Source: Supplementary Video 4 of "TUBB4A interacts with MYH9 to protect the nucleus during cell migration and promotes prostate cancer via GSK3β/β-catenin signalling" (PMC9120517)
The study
The authors use CRISPR/Cas9 to knock out TUBB4A, a β-tubulin isotype, in human prostate cancer cell lines, and test what this does to growth, migration, the cytoskeleton and the nucleus, in culture and in mice.

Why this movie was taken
It is the knockout half of a pair of random movement assays in DU145 cells; Video 3 is the scramble control. Cells carry a 53-nucleotide deletion in both TUBB4A alleles. They were plated sparsely on a flat surface (methods describe a collagen coating) and kept at 37 °C with 5% CO2 on an automated microscope. The single panel is greyscale transmitted light, apparently phase contrast, with no fluorescent marker. Methods give one picture every 30 min for 24 h, which fits the 49 frames. No clock or scale bar is visible in the frames shown; methods state a 20× field, but the pixel size is not given.

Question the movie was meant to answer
How do DU145 cells without TUBB4A move on a flat surface over a day, for comparison with control cells?

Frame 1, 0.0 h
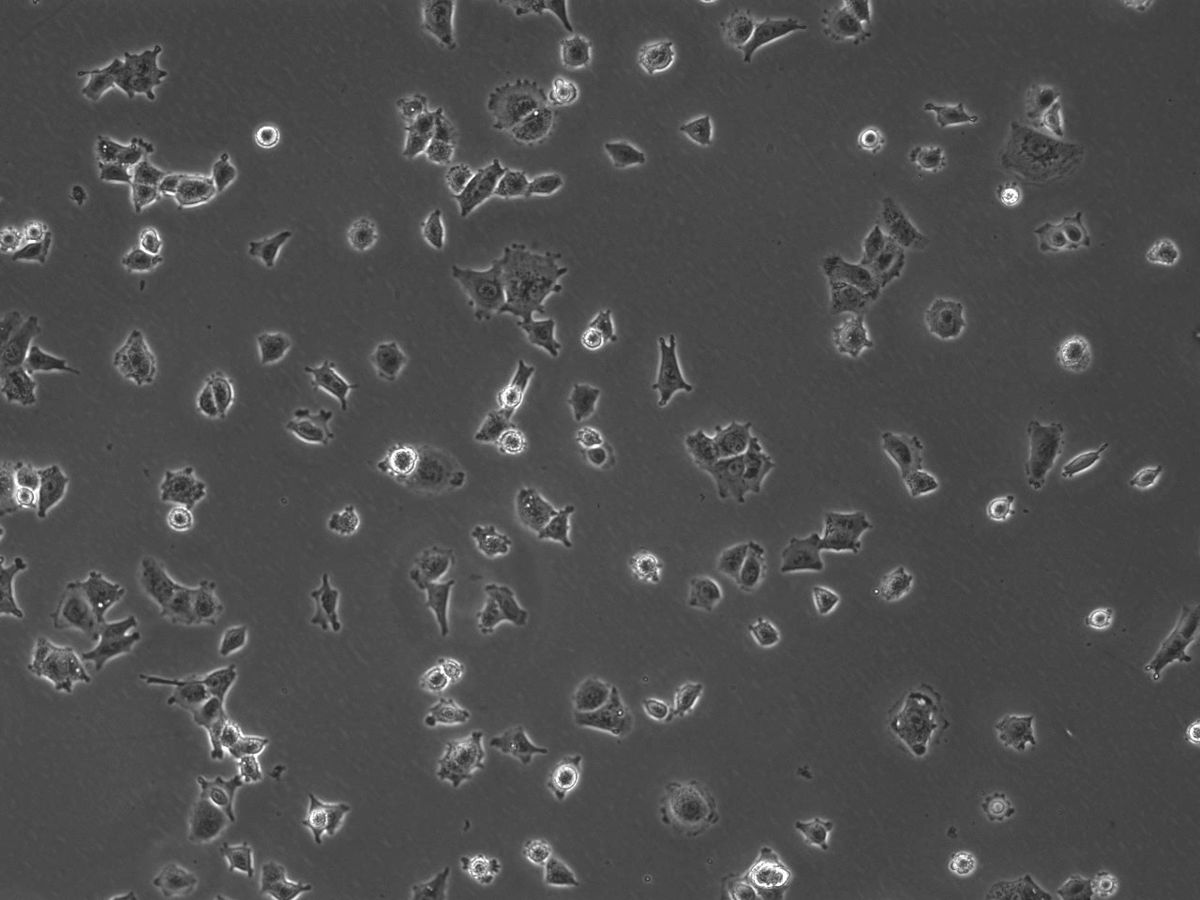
These are DU145 cells, epithelial-like human prostate cancer cells, with both TUBB4A alleles disrupted, so they build microtubules from their remaining β-tubulin isotypes. Crawling on a flat surface normally depends on actin pushing out a front, integrins gripping the collagen, and myosin pulling up the rear. Microtubules bias this cycle by delivering membrane and signals to the front, turning over adhesions and positioning the nucleus. The movie asks how well cells lacking one β-tubulin isotype adhere, polarise and migrate over a day.

The cells have already attached, but to very different degrees. Many are flat and phase-dark, with short, blunt protrusions around much of their edge, which suggests actin is pushing in several directions without one dominant front. A few are elongated or drawn into a tail, as expected of polarised cells. Rounded, phase-bright cells are thick and weakly spread; one frame cannot tell late spreading from mitosis or dying. Many cells sit in pairs or small islands, probably held by cell–cell contacts, and some close pairs may be recent sisters. A few cells are several times larger than their neighbours, perhaps polyploid, though DU145 cultures vary in size anyway. Speed, and any knockout effect, cannot be judged yet.

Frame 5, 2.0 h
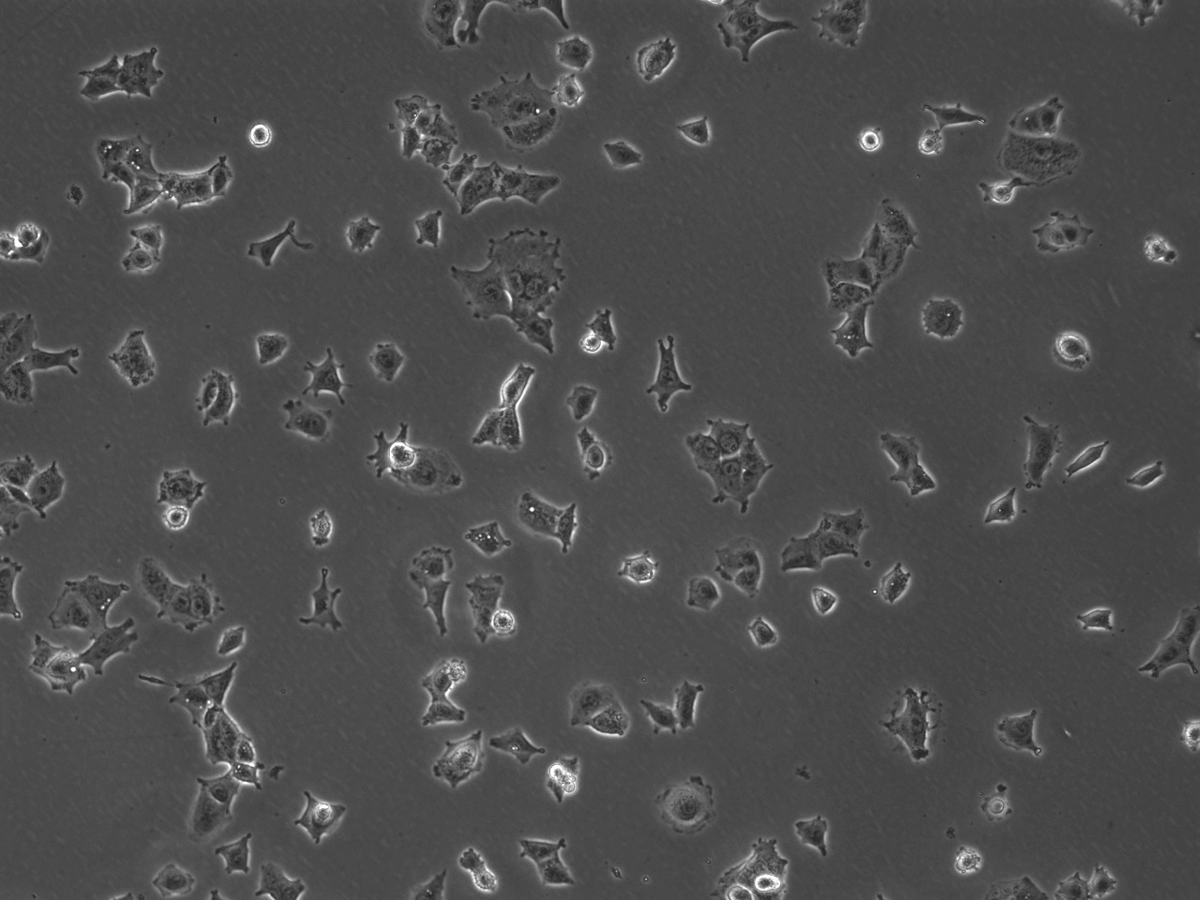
Attachment is still maturing: over these two hours the main activity is spreading, not travel. Many cells that were rounded and phase-bright have flattened into angular or spindle shapes, some within the first hour, which answers the earlier uncertainty for them: most were late spreaders or perhaps newly divided cells, not dying ones. Actin polymerisation is probably pushing the edge out while new integrin adhesions hold it to the collagen, so losing TUBB4A does not block spreading. One rounded cell overlapping a very large flat neighbour sends out several arms, yet its body stays thick.

Already spread cells mostly extend and retract projections around the same spot, as expected when competing fronts cancel out. Without the control, this cannot be called a knockout effect. A few cells remain round. One, below centre, becomes two-lobed only at 2.0 h, possibly cytokinesis, though blebbing could look similar. The new round cell beside a flat one probably drifted in and settled rather than rounding up for mitosis.

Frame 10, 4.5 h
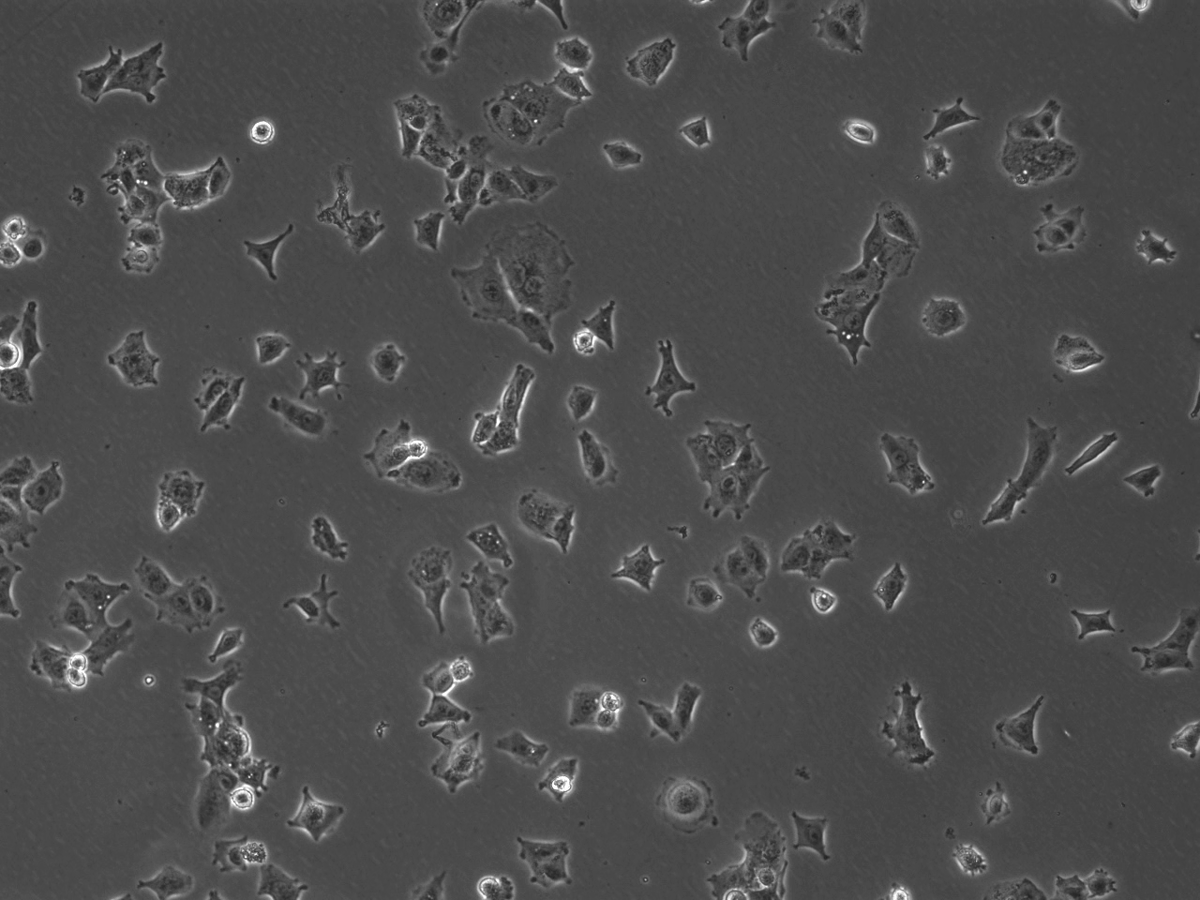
At least one knockout cell divides in this interval and a second begins to, so losing TUBB4A does not stop these cells from building a working spindle, presumably from the remaining β-tubulins. In a flat pair below centre, one cell rounds up and turns phase-bright by 2.5 h, stays round at 3.0 h, and is two round daughters by 3.5 h. Rounding probably reflects adhesion release plus cortical actomyosin tension; the daughters are still thick and bright at 4.5 h. In the lower-left group, a flat cell draws in by 3.5 h, is an oval ball at 4.0 h and has two round lobes at 4.5 h, as expected of cleavage on top of its spread neighbours.

A ball appears against the lower-left chain at 3.5 h, where no chain cell is lost, so it more likely settled there than rounded up for mitosis.

The earlier two-lobed cell does not resolve into two clear daughters: one compact bright body remains on a flat cell, which weakens the cytokinesis reading.

Late spreading continues, with several round cells flattening into angular or star shapes. Most isolated cells remodel their projections but stay within about a cell length of their start. On the right, two elongated cells meet end to end, so contacts still form.

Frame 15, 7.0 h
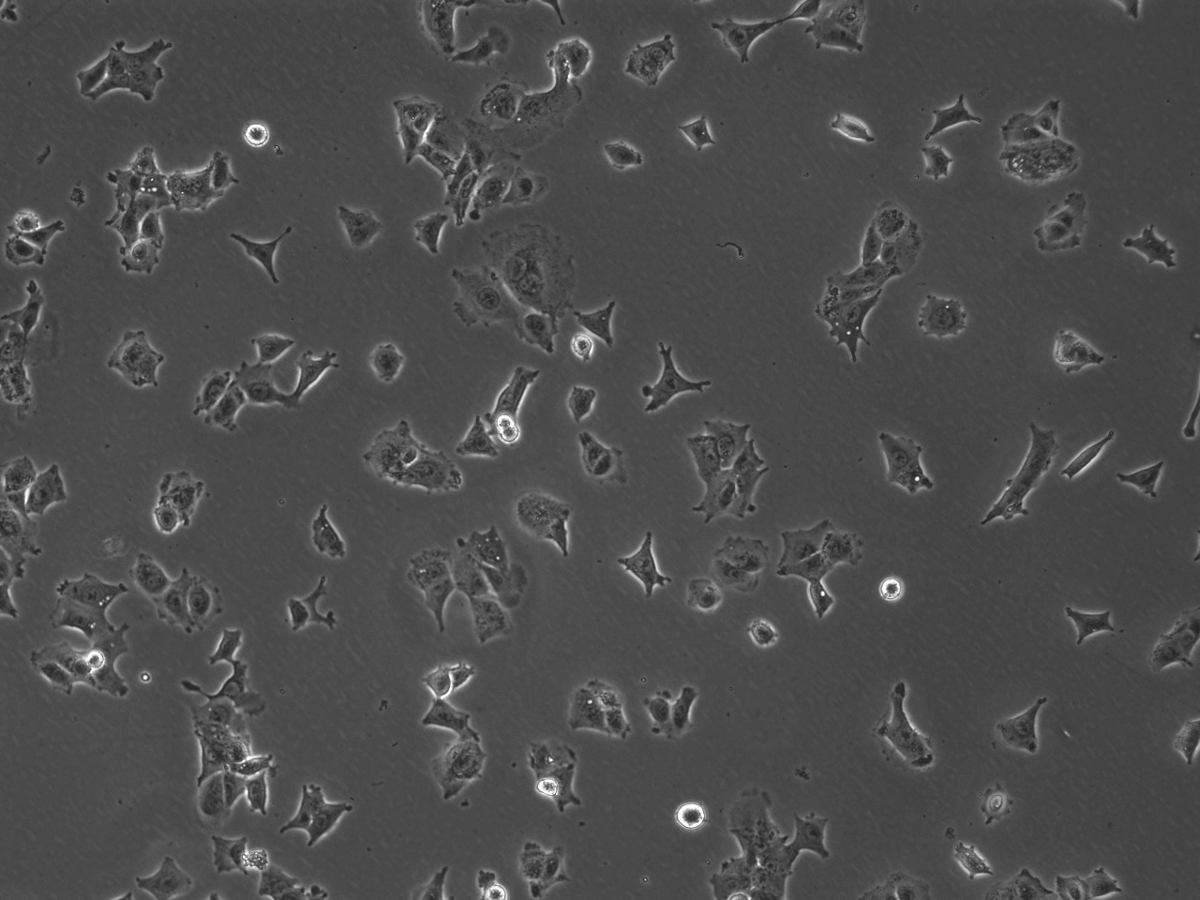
Division now becomes a major activity alongside spreading, though one attempt is uncertain. In the lower-left group, the two-lobed cell is two round daughters at 5.0 h, and they are still thick beside their flat neighbours at 7.0 h. In the elongated central pair, one cell is flat at 5.0 h, round and phase-bright by 5.5 h, and oval to two-lobed at 6.5–7.0 h, while its small triangular neighbour pulls away. This fits mitotic rounding, and the waist may be the start of cleavage, but separate daughters are not established. Two isolated cells, an angular one right of centre and a very flat one near the bottom, have also rounded by 6.5 and 7.0 h. Mitosis is likely, but they have not split, so detachment or death remains possible.

The lower-centre daughters have flattened beside their neighbour, so they exit mitosis and re-adhere within hours. The ball that settled on the lower-left chain flattens after 6.0 h into one small elongated cell, so it was viable and late to spread.

Some cells do travel: one elongated cell at left moves about a body length to join a star-shaped neighbour, and two others join nearby cells. New contacts probably capture these moves, enlarging islands, while most single cells still stay near their start.

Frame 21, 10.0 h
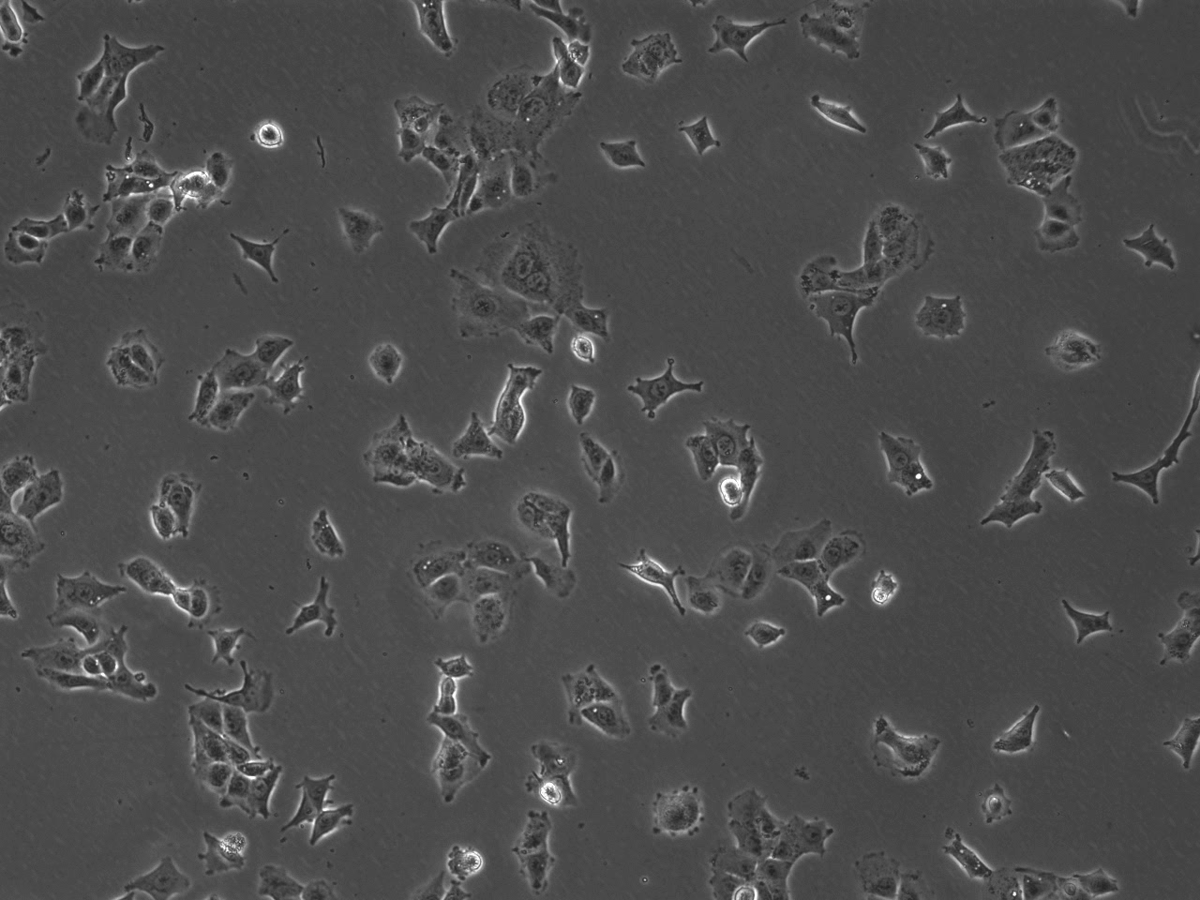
The knockout cells complete several divisions, and most end in clear pairs. Of the two isolated rounded cells, the one right of centre becomes two-lobed at 8.0 h and a clear pair by 8.5 h, which settles it as mitosis. The one near the bottom is two round daughters at 8.5 h; they press together by 9.0 h and spread so tightly that no border shows at 10.0 h. Overlap of two daughters is the simpler reading, although a regressed furrow would look the same. A cell atop the lower column divides by 8.5 h. In a group at left, a cell pulls up between its neighbours at 8.5 h, is a ball at 9.0 h and two bodies at 9.5 h, and both flatten by 10.0 h. A cell in the central-right island rounds at 8.5 h without splitting.

The central elongated cell behaves differently: its waist is gone at 7.5 h, it stays round until 9.0 h, then flattens with no resolved daughters. Failed cytokinesis, mitotic slippage or overlapping daughters could each explain this.

One cell becomes strongly polarised. At the edge of the central island it pushes out a broad, thin, fan-shaped lamella, and by 10.0 h only a narrow rear still holds it to the island. Most single cells remain local; a star-shaped cell narrows into a spindle and touches a neighbour.

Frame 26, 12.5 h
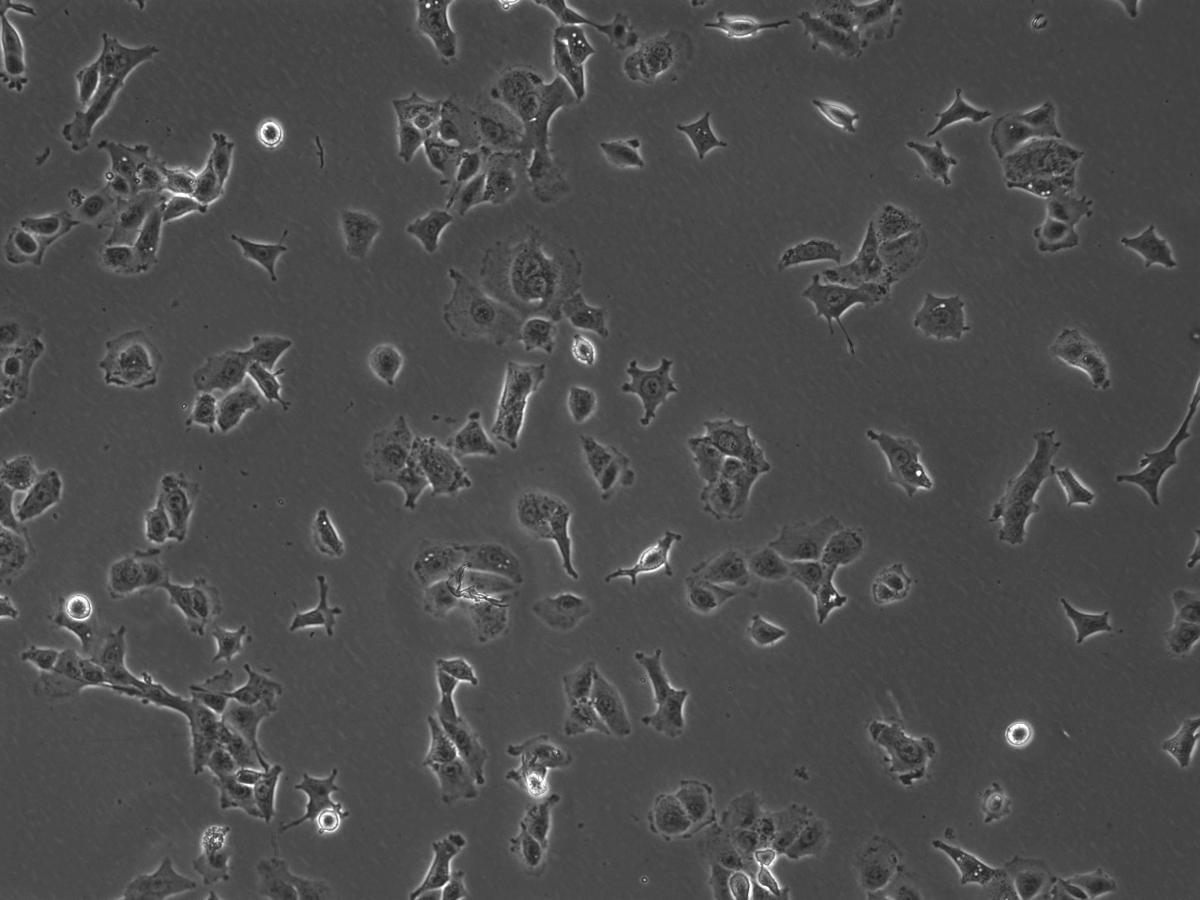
Division continues, and the knockout daughters now re-spread and become distinguishable. Near the bottom, the closely pressed daughters show a clear border by 11.5–12.0 h, so that division succeeded. In the central-right island, the cell that rounded at 8.5 h forms two bodies by 10.5 h and both flatten into the island, confirming mitosis about 2 h after it rounded.

New rounding, probably mitotic, begins in an isolated lower-right cell by 11.0 h and in two lower-left cells by 12.0–12.5 h; none has split. The persistently round cell at upper left shows neither cleavage nor spreading, leaving poor adhesion or death more likely than a long mitosis.

The clearest migration so far is the fan-shaped cell of the central island. It breaks its rear contact by 10.5 h, slides along the tail of the central teardrop cell with its lamella leading and its nucleus behind, and is free by 12.5 h. Actin assembly across one broad front with rear retraction would produce this, so TUBB4A is not essential for a cell to polarise and crawl.

Contacts are reversible elsewhere too. The two lower-left groups join through elongated cells by 11.5 h, and a cell leaves an upper-right island. Most isolated cells still reshape locally.

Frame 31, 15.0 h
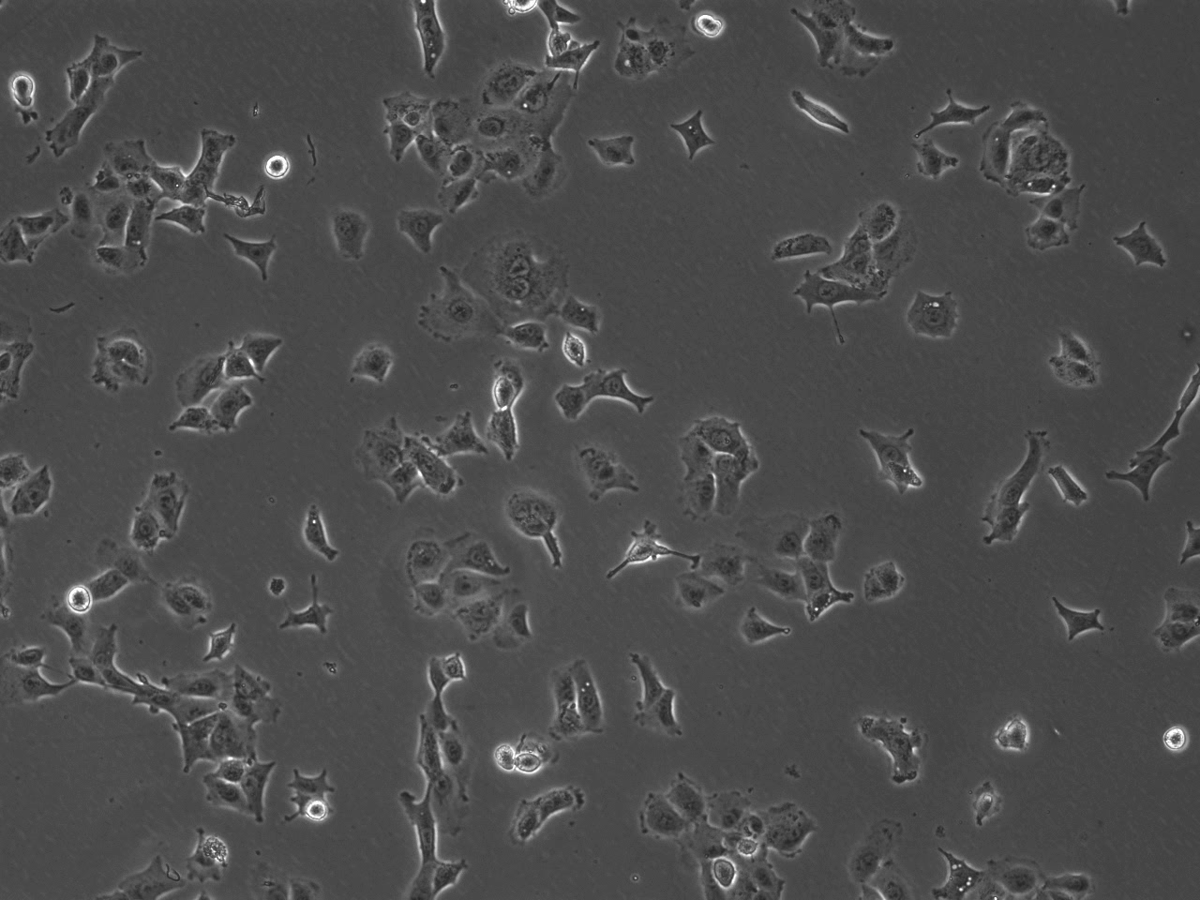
Knockout cells keep entering mitosis, but not every rounded cell divides. A spindle-shaped cell at the top rounds up by 13.0 h and is two-lobed at 14.0 h, consistent with cleavage, though the lobes are pressed together at 15.0 h. The isolated lower-right cell, round since 11.0 h, elongates at 13.0 h, bulges into several lobes at 13.5–14.0 h and re-spreads at 15.0 h as one small angular cell; failed cytokinesis after anaphase-like elongation is a plausible reading. Farther right, an angular cell that was spread at 13.0 h has rounded up by 13.5–14.0 h and stays a ball.

Of the two lower-left round cells, one stays round, and the other looks two-lobed at 14.0 h but single again by 15.0 h. Mitotic delay, blebbing or a loose overlying cell all remain possible.

Directed movement is clearest beside the central island, where the fan-shaped cell that had left it turns back and makes contact by 14.5–15.0 h, closing a loop of roughly two cell lengths since about 9.5 h. Its lamella leads again, so it re-aimed its front. The star-shaped cell extends an arm to a small neighbour. Actin-driven fronts probably power both moves; most isolated cells remain local.

